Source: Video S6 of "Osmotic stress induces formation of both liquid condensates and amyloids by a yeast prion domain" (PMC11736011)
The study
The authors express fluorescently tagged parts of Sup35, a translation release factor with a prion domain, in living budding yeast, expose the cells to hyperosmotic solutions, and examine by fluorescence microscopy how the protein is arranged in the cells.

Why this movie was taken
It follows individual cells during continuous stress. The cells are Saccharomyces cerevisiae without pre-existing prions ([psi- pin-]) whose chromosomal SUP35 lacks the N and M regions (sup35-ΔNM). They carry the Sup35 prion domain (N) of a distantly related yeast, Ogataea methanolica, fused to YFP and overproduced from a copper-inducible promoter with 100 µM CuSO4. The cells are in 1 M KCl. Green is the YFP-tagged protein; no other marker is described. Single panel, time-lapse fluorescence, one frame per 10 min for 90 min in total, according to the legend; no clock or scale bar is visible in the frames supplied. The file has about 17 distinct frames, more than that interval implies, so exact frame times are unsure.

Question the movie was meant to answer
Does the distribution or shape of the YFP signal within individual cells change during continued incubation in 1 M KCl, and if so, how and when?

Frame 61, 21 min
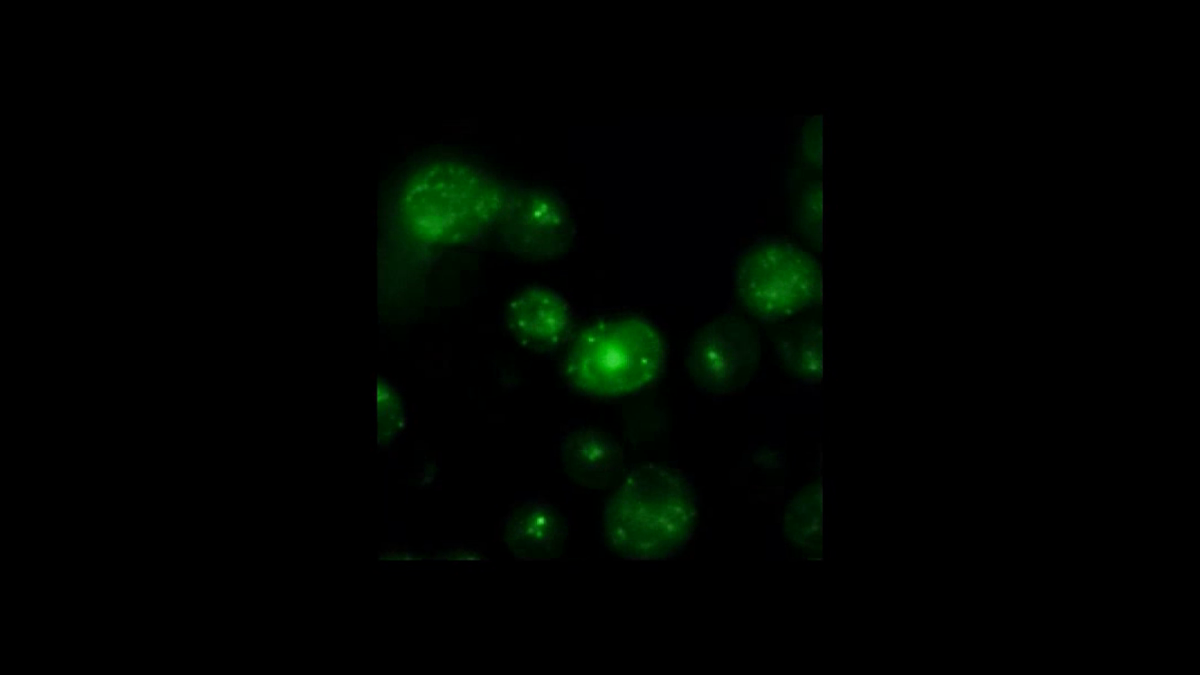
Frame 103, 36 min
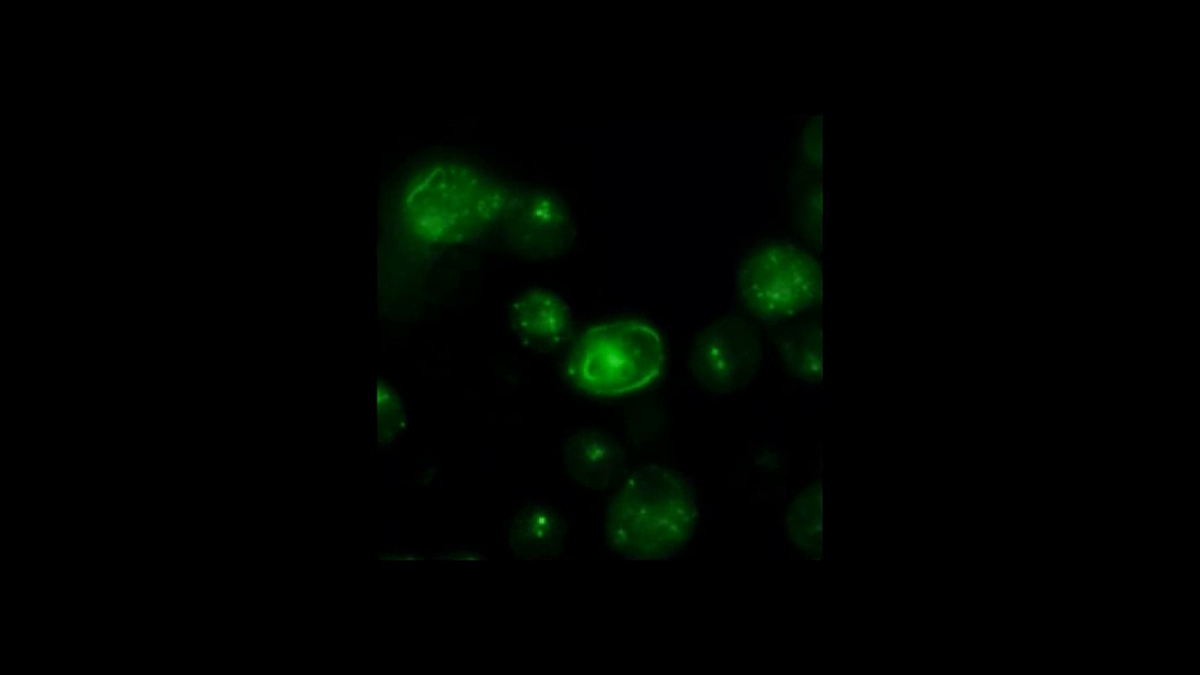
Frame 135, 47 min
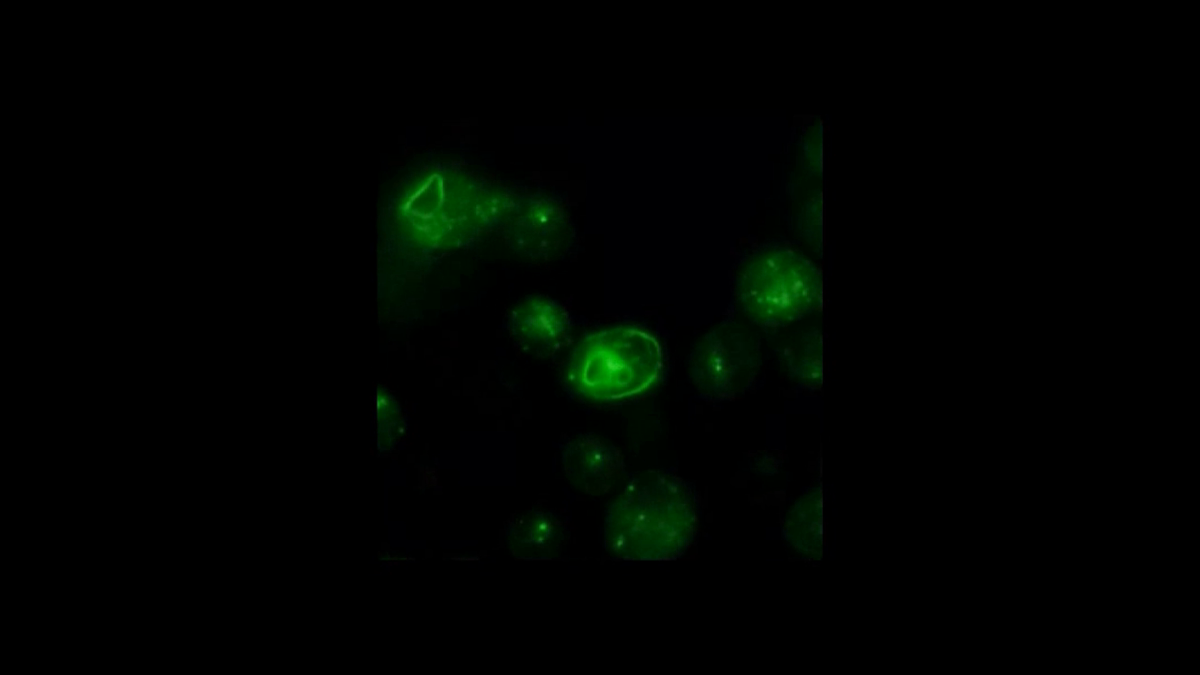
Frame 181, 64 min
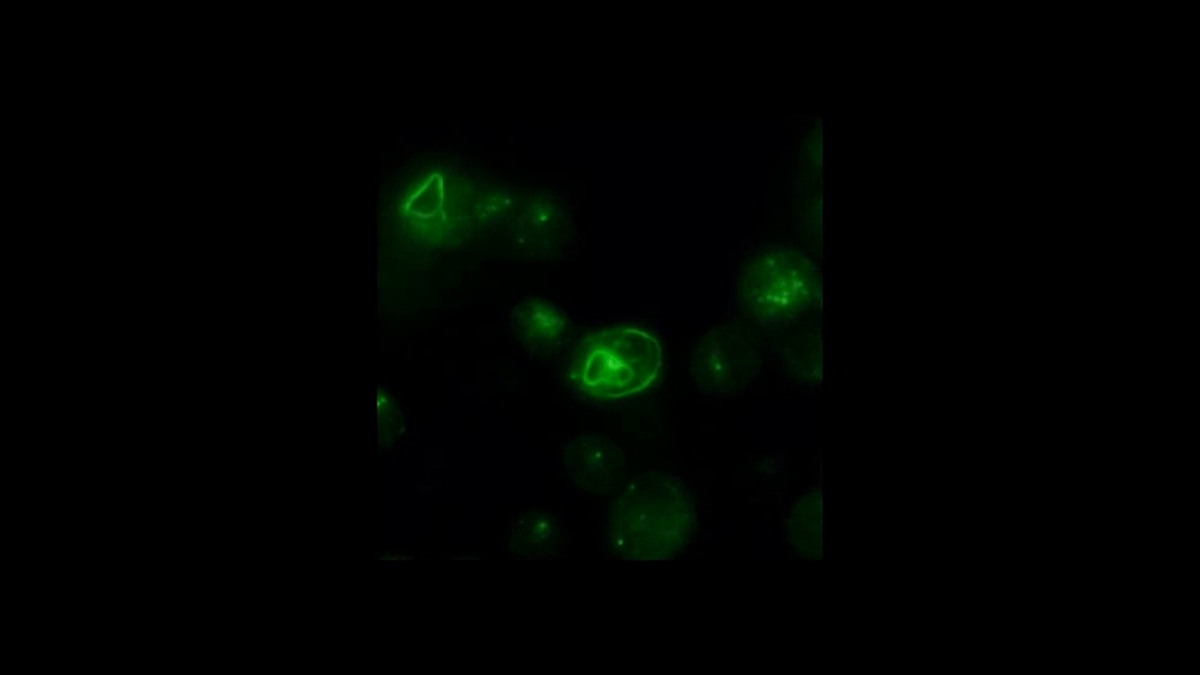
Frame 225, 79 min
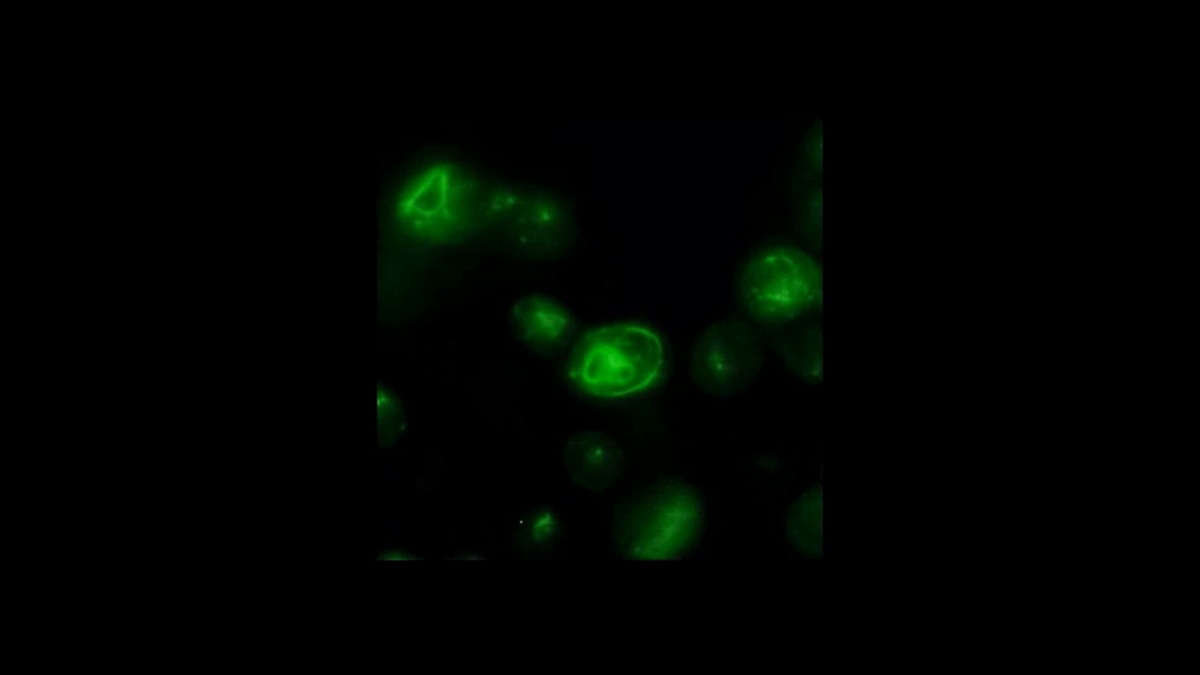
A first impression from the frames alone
De novo N-YFP fibres form within tens of minutes in a [pin-] background, with single-loop and multi-strand architectures. Seen: the upper-edge cell makes one main loop, whereas the larger central cell and later the bright cell show several strands in different places within one step while shapes then persist. Known: in yeast, prion formation by overproduced native Sup35 normally needs [PIN+], and these cells have neither that nor a native Sup35 prion domain. Inference: conversion without that helper is notable. Different architectures may reflect the number of nucleation events, fragmentation or confinement. Overproduction alone may suffice and shape does not prove amyloid.

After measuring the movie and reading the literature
Foreign prion-domain fibres form without a helper prion
In one salt-stressed yeast movie without the usual helper prion, 2 of about 10 cells clearly turned from dots of a foreign prion domain to fibres (one a single loop, one several strands), a conversion that the source paper already reports.

What is untested comes first. No time-matched unstressed culture was found, no amyloid or [PIN] test was made on the filmed cells, and ten-minute single-plane images cannot count nucleation events.

The fibres themselves are real, in 2 of about 10 cells. The file holds ten images ten minutes apart, not seventeen. In the upper cell a faint line at 20 min lengthens into a triangular loop by 40-60 min (strict ridge 0, 42, 72, 76, 103 px from 20 to 60 min). In the larger central cell an outer arc and an inner loop appear between 20 and 30 min (50 to 185 px; line-opening signal 336 to 506) and keep their shape. The bright right-hand cell is only suggestive: its line signal ends at 275 after starting at 225. Dim punctate cells show no rise.

Other O. methanolica movies agree. By eye about nine initially fibre-free cells in S7 gain fibres, although two more were already filled at time zero. S8 has one converting cell, and S9 one of two large punctate cells; the second simply lost its puncta. Two S. cerevisiae movies show puncta only, but are too short to be controls.

The first reader is right that conversion without [PIN+] is unusual for native Sup35 and that shape does not prove amyloid. The paper supplies population tests: ThT binding and resistance to hexanediol and detergent, and, in a chimeric strain, mostly guanidine-curable prions without [PIN+]. It counts 44 of 87 N and 62 of 62 NM condensate-bearing cells converting, and filament-bearing cells rising from 21/565 to 161/564 in KCl. Fig. 9A appears to show this very upper cell. Best explanation: a readily nucleating foreign prion domain, with salt preserving the condensates. Stress is not essential, since some unstressed cells convert, on small and inconsistently reported numbers (4/12 and 1/4, or 1/3 and 1/5).

Architecture is the one element I did not find discussed. Its nearest precedent is PMC5427932: in [PIN+] cells one focus gives one ring and several foci give several lines. What remains is one cell of each kind in a [pin-] background. Both began with a dozen or so puncta, which does not favour starting punctum number as the cause; fragmentation, concentration or membrane guidance remain open. The 20-30 min onset is earlier than the text's 40 min, but Fig. S4A already shows 10-20 min in a related strain.

Verdict: real in 2 of about 10 cells, already in the source paper, low residual interest.

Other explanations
1. Cryptic [PIN+] or another seed. For: the classic requirement. Against: strain cured by GuHCl; in the chimeric strain [PSI+] derivatives lacked aggregated Rnq1 (2 of 10 tested colonies shown); S. cerevisiae N/NM condensates gave no filamentous amyloid. Not tested in the filmed cells. About 0.04.

2. Overproduction alone, stress irrelevant. For: some unstressed cells convert. Against: conversion also occurs without added copper, later, though expression is then still about 15-18 times endogenous Sup35 for the S. cerevisiae constructs and similar for O. methanolica. Filament-bearing cells rise 21/565 to 161/564 between 5 and 100 min in KCl, with no 100-min unstressed match found. About 0.12.

3. Non-amyloid fibres, or protein coating a vacuole or the cortex. For: the central cell's arcs follow the cell edge and enclose a dark area. Against: the upper loop is triangular; ThT and SDD-AGE are positive in the paper. Non-amyloid about 0.04; membrane guidance of shape, compatible with the best explanation, 0.3-0.4 and untested.

4. Focus or display artefact. For: focus and brightness change. Against: a single line lengthens over 20-60 min and the line signal rises in two cells while dim punctate cells do not. About 0.02.

5. Architecture set by concentration, fragmentation or bundling after one nucleus rather than by nucleus number: about 0.45, not excluded. It concerns shape only.

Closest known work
PMC11736011 (source, opened): same movie and same conclusion on conversion in [pin-] cells. Left over: per-cell architecture.

PMC5427932 (nearest independent paper, opened): in S. cerevisiae Sup35PrD-GFP [PIN+] cells, 92 time-lapsed cells follow four pathways, including one focus to one ring and several foci to several lines, growing in two directions. Same: the architecture dichotomy and its proposed origin. Differs: [PIN+], no osmotic stress, native domain. What is left as new is only that both architectures also occur in a [pin-] background with the O. methanolica domain, seen here in one cell each.

PMC4287349 (opened): in [PIN+] cells, dots near the vacuole grow into peripheral, later internal, rings over 24-48 h; other overproduced aggregating proteins can replace [PIN+].

PMC2694167 (opened): a P. methanolica NM chimera did not become a prion spontaneously without [PSI+] when not overproduced; this limits the generality.

PMC11921396 (opened): overproduced S. cerevisiae Sup35-GFP gave no ribbons or rings.

Search hits not opened: PMC3098188, PMC10526957, PMC9321047.

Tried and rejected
The '17 frames' timing: rejected, 10 images.

Loose ridge filter: it fired on puncta and gave 30-70 px 'strands' in fibre-free cells and in the bright and central cells at 0 min. The strict ridge and line-opening were used instead. The strict ridge falls in the upper cell after 60 min (103 to 62-75 px), and line-opening drifts down in the central cell (623 at 60 min to 558 at 90 min); neither is read as loss of fibres, but neither shows continued growth.

Vacuole-outline test: the loop-interior measurement found no closed region, so this is untested.

Depletion of soluble protein: upper-cell cytoplasm fell 82.6 to 43.2 then rose to 61.0, but whole-panel brightness also fell and rose, so it is not claimed.

S7 as entirely de novo: rejected, two very bright cells already had a ring or mass at time zero.

S1 and S3 as negative controls for conversion: rejected as conclusive, exposure is too short (5 min; 1 h plus minutes).

Strand-number statistics for N versus NM: too few N cells.

